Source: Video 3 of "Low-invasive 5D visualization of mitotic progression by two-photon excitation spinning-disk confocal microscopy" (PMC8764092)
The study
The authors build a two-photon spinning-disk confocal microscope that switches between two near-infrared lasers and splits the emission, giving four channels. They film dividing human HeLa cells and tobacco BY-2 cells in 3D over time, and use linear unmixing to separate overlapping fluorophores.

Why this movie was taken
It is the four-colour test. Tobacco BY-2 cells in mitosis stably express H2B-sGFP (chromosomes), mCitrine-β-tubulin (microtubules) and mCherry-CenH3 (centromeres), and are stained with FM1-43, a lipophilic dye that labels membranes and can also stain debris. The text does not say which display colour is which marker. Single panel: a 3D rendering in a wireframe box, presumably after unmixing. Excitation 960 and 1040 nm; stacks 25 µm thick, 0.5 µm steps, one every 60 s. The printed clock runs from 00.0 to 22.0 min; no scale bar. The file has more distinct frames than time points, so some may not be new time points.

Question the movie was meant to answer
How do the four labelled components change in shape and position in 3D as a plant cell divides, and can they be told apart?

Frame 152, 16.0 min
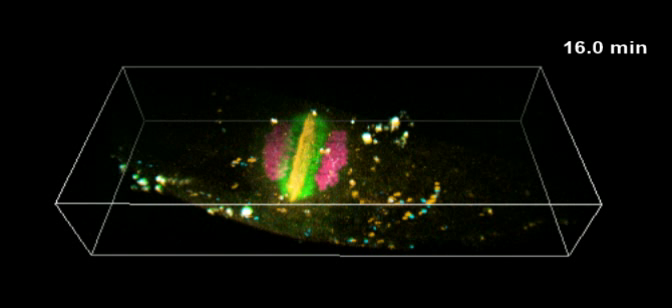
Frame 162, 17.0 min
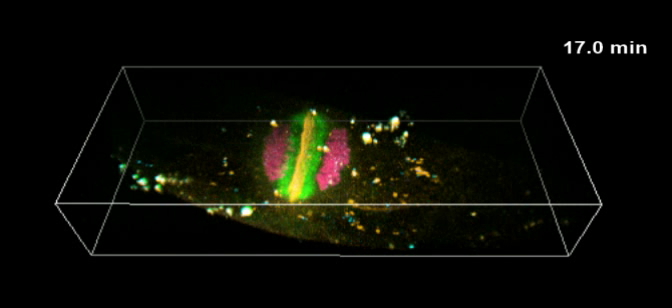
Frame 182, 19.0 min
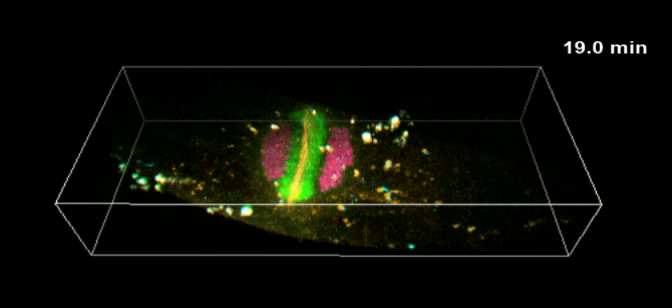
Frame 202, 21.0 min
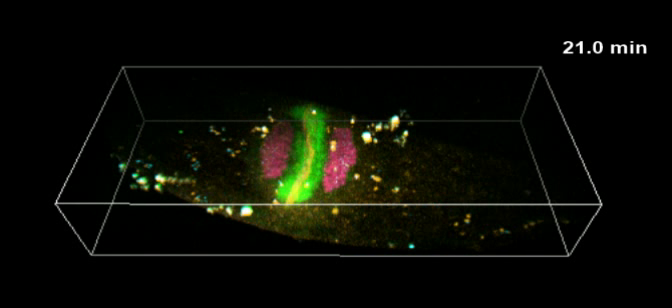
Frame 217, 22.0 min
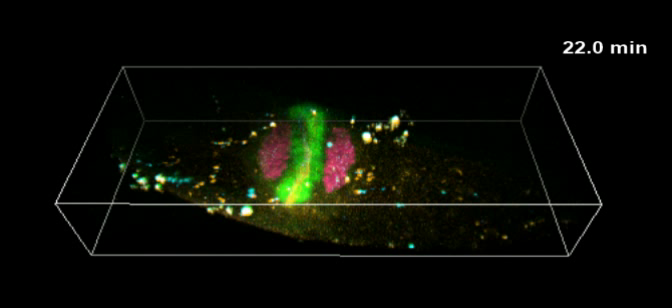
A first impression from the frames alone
The plate's FM1-43 band collapses to a fine line in about 4 min while its microtubules stay engaged. Seen: at 16 min the membrane band is a broad strip. It is clearly narrower at 17 min, about half that by 19 min, a thread by 20 min, and nearly lost through the far half by 22 min. Tubulin on both faces stays as wide or gets wider, and the chromatin sets keep their orientation. Known: cell plates mature from swollen vesicle and tubule networks to thin sheets, and excess membrane is retrieved. Usually microtubules clear from regions that have matured. Inference: membrane consolidation or retrieval may run ahead of microtubule clearance here, so the two would be uncoupled in time. Bleaching of a membrane with little turnover, changing dye access, or errors in separating FM1-43 from mCitrine could contribute.

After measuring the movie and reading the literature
Cell plate dye fades; "thread" is mostly display
In the one dividing tobacco cell filmed, the membrane dye on the new dividing wall fades from about 16 minutes everywhere except near one growing edge; the collapse to a fine line depends on how the 3D picture was drawn, and the movie cannot show whether microtubules stay in the faded part.

A plant cell divides by building a cell plate outward between two facing arrays of microtubules, the phragmoplast. The first reader saw the FM1-43-stained plate collapse to a thread between 16 and 22 min while its microtubules stayed, and suggested that membrane consolidation runs ahead of microtubule clearance.

The deciding tests could not be run: no raw stacks to reslice, no static membrane to measure bleaching, and no second FM1-43 cell. Everything below is one cell of one, in display values.

The dye loss is visible. Over 23 genuine time points, the mid-plate band goes from about 20 px at 15 min to 10 at 17 and 6 at 20, and its integrated signal falls with it, 2893 to 1223 to 645. Signal is lost, not gathered into a thinner line. Central rows reach half-loss at 17 min, flanking rows at 19, rows near the lower edge at 22 or not at all. It is not a clean age-ordered wave: the top rows filled late, at 12-13 min, yet faded by 19-21, and across the band the right side faded first. Intensity had also been sliding slowly since 9-11 min.

The thread misleads. The paper's Fig. 4C shows the same cell at 21 min from another angle, and the plate is still a broad, bent, much dimmer sheet. My inference is that its faded face drops out of view in the movie, leaving the brightest line.

The microtubule half cannot be read from this projection. Tubulin over the middle may belong to the rims of a ring, and its apparent rise depends partly on my colour separation. In the FM1-43-free movie, one cell, the phragmoplast opens into a ring about 10-15 min after forming. That would put clearing here near the time of dye loss, which is weak evidence against uncoupling.

Bleaching probably contributes: the blue-display signal of debris falls by about half, although its red and the cytoplasmic haze change little. A fast fall with one growing edge spared fits maturation somewhat better. Unmixing matters too: the FM1-43 image is strongly amplified, and the last remnant turns blue.

Membrane removal during maturation is established, as is clearing of central microtubules at that stage. The source paper shows the dim plate at 21 min but does not discuss it. Verdict: fading seen, narrowing exaggerated, cause untested, uncoupling undecided and unlikely.

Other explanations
(1) Bleaching with little dye replacement, about 22% as main cause, likely a contributor. For: blue (mCherry-display) signal of two static debris falls 174 to 73 and 195 to 105 from 4 to 22 min; H2B red falls 204 to 184 from 16 to 22 min; plate intensity already slides from 9-11 min. Against: red of the same debris falls only 221 to 199 and 232 to 215 from 16 to 22 min; cytoplasmic red haze stays at 19-26; the plate halves between 15 and 18 min (165 to 80), and the lowest edge keeps its dye.
(2) Unmixing or display error, about 10%. For: FM1-43 bleeds into all four channels; its inverse row multiplies Ch2 by 23.46 and subtracts the others; the last remnant is bluish; clipping. Against: the tubulin-channel term is small (-1.56); Fig. 4C shows dimming too.
(3) True uncoupling, membrane lost before microtubules clear: about 8%, untested.
(4) Pure geometry, plate turning edge-on at constant dye: about 5%. For: the plate bends after 19 min. Against: signal falls with width; the right part fades in place while the left edge holds.
(5) Green hiding the plate through opaque rendering: under 5%; in Video 2 green over magenta mixes to white.
Depth-dependent dimming could help explain why the far (upper) end fades before the lower end despite being younger; not separable here.

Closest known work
Nearest: PMC8825336 (opened): plate adds at the edge and matures from the centre; excess membrane is recycled; cites tomography estimating 70% of membrane removed. Same: membrane loss with maturation. Differs: model plus EM background, no live dye trace.
PMC7866812 (opened): in wild-type Arabidopsis roots central microtubules disassemble simultaneously with maturation of the central plate; they persist in the lagging zone in a katanin mutant. This coupling is what the reader's inference would contradict.
PMC12804373 (opened): review; central microtubules disassemble where plate has formed, leaving a peripheral ring.
PMC2490694 (opened): BY-2 plates stained with FM4-64, time-lapse profiles and expansion rates; the passages read discuss growth, not late loss.
PMC12058911 (opened): BY-2 4D imaging of early plate formation; the passages returned give no dye loss.
PMC10355833 (abstract opening only): plate-to-plasma-membrane transition.
Left as new: only a minute-scale FM1-43 fading trace in one BY-2 cell, uncalibrated.

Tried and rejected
Repeated frames: real updates every 10 frames, so 16-22 min is 7 time points. Second file of the video: same content, not a replicate. Simple red profiles were contaminated by H2B, mostly at 3-8 min; replaced by checks, which agree on the fall. Debris as bleaching control: blue and red disagree, so inconclusive. A strict age-ordered maturation wave: rejected, because top rows break the order. A true rise of tubulin in the plate middle: not established, because the estimate depends on subtracting orange. Searches 20, 21, 22, 27, 28, 29, 34, 35, 36 found no paper with this exact timing; cell-plate papers cited by the reviews were missing from the index, so absence is weak.

